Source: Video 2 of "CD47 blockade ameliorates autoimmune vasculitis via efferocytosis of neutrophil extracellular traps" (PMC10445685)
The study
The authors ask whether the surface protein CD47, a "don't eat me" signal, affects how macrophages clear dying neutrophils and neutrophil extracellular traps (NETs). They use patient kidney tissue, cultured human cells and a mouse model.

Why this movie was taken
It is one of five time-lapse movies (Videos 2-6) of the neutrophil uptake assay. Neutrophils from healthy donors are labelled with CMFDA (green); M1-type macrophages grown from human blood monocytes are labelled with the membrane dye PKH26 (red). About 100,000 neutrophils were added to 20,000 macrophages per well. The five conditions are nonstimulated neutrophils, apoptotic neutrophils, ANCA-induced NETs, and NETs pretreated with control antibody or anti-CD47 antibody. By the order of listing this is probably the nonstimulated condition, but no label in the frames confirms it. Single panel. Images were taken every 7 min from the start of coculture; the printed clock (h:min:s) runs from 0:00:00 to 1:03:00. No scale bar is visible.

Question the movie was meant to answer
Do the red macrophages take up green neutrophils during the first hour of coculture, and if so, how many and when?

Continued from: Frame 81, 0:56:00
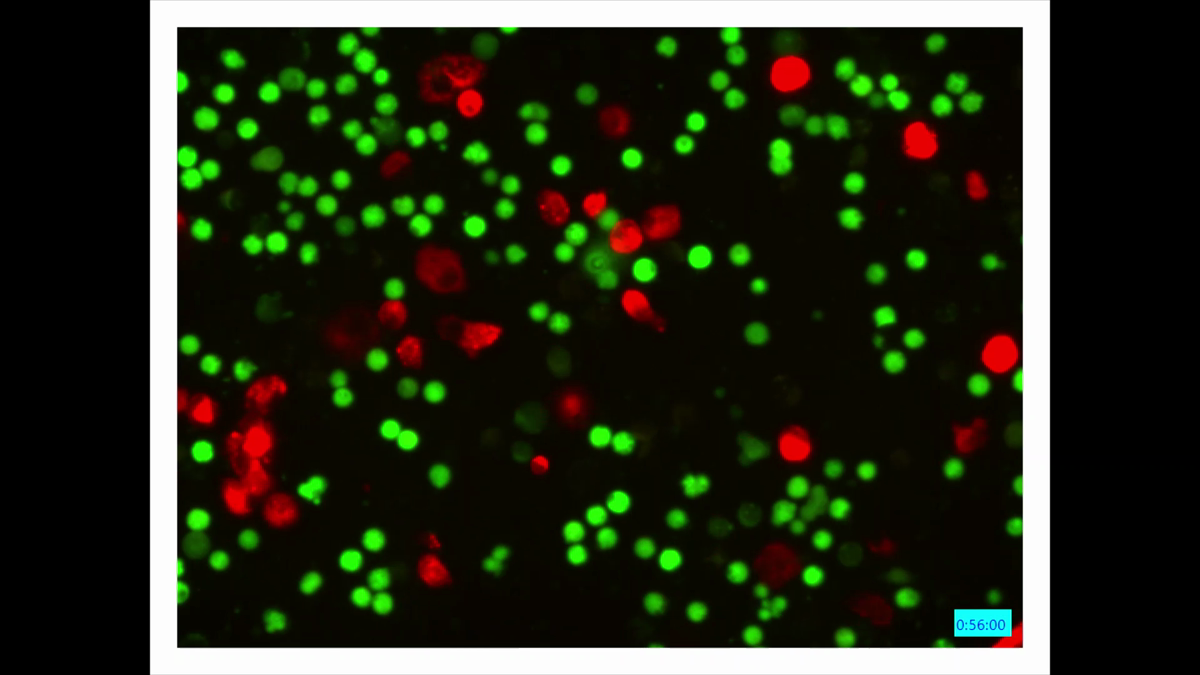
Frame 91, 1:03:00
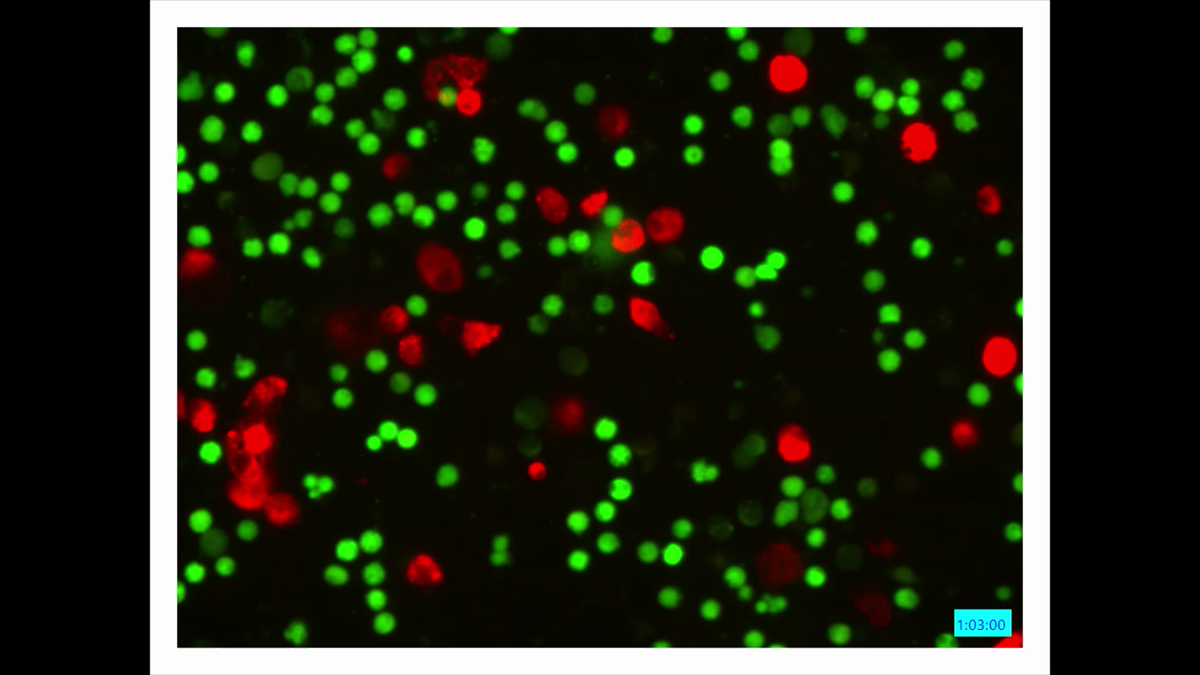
The ragged macrophage in the upper group gives the best late uptake candidate. A round CMFDA-positive body, about as wide as a whole neutrophil, now sits at its lower edge beside its rounded neighbour, where PKH26 overlaps it; nothing was there seven minutes ago, although two neutrophils lay just below. A neutrophil held in a cup or just internalised could look like this, but so could one lying over or under the membrane. The movie ends before it can be seen whether the overlap persists.

A central macrophage is a second, weaker case. The hazy patch beside it has lost its clear ring, and faint CMFDA now extends over more than half the macrophage. The signal is diffuse and continuous with haze outside the cell, so defocused or released material is more likely than ingested cargo. The neutrophil between this cell and its neighbour remains round and outside.

Several neutrophils keep fading as they widen: the first to dim is almost invisible, and the lobed group is now one smooth, pale oval. Most others are compact and barely move. Over the hour I count no confirmed uptake and two unresolved overlaps at 1:03. Weak "eat me" signalling on mostly intact neutrophils could explain this, but some cells apparently failed without being engulfed, and the movie alone cannot show that CMFDA-labelled cells were protected by CD47.

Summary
Macrophages take up a neutrophil by recognising surface cues, building an actin-rich cup and closing it. From other work, CD47 on the target restrains this through SIRPα, which activates phosphatases that limit myosin at the contact (PMC7520676). Here that sequence was never clearly completed. At 0:00 mostly round neutrophils lay among scattered macrophages, and one overlap with a central macrophage was gone by 0:07. By 0:14 bright neutrophils had more than tripled, probably by settling from suspension, yet contacts stayed superficial. By 0:21 many had drifted together while most macrophages stayed in place; a few neutrophils beside macrophages held on, suggesting weak adhesion. A second central overlap at 0:35 came apart by 0:42, and a faint one over the large upper macrophage at 0:49 was gone by 0:56. Macrophages kept reshaping, so lack of cytoskeletal activity is an unlikely explanation for the absence of uptake. From 0:42 several neutrophils faded far faster than their neighbours and widened, probably through membrane failure, while most stayed compact. At 1:03 a neutrophil-sized body overlapped the ragged upper macrophage, and faint haze overlapped a central one, both too late to follow.

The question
I count no confirmed uptake in the first hour and two unresolved overlaps at 1:03: the round body in the upper group, the better candidate, and the diffuse haze on a central macrophage. The movie answers the question partly: uptake is rare or absent in this field, but not shown to be zero. The overlaps at 0:00, 0:35 and 0:49 had each separated by the next image, so none was completed ingestion. In the companion Video 3 (apoptotic neutrophils by listing order), one macrophage keeps CMFDA-positive bodies bordered by PKH26 from 0:21 to 1:03; no neutrophil here does so. Total overlap there was also several-fold larger at most times, though that field holds more neutrophils. Low uptake would fit nonstimulated neutrophils, but the condition is unlabelled, and Video 5 (listed as NETs with control antibody) is similarly low, so low overlap does not identify it. One movie alone cannot show a role for CD47.

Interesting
1. The same small central macrophage appears to meet and lose neutrophils twice (0:00, 0:35). It might probe targets and reject them, or drifting cells might merely pass over it. Confidence is low. Confocal imaging every few seconds, with an actin reporter and SIRPα or CD47 blockade, could test whether cups start and abort.

2. Some neutrophils lose CMFDA individually. One in the lower field drops from saturated brightness to less than half between 0:35 and 0:42, then fades almost to background as it widens; another becomes pale and angular by 0:56, and a lobed group becomes one pale oval by 1:03. Lysis is likely, and spontaneous NET release is possible; confidence is high for the dye loss and low for the route. Annexin V, an impermeant DNA dye and neutrophil-only wells would test this. If such cells are left uneaten, apparent failure of uptake is not simply due to all targets being healthy.

3. The ragged upper macrophage has a CMFDA-negative hollow from the start, and its neighbour from about 0:28, well before the late candidate. They are therefore not evidence of earlier neutrophil uptake. Whether they are nuclei or vacuoles is uncertain; a nuclear stain and a LAMP1 marker would distinguish them.

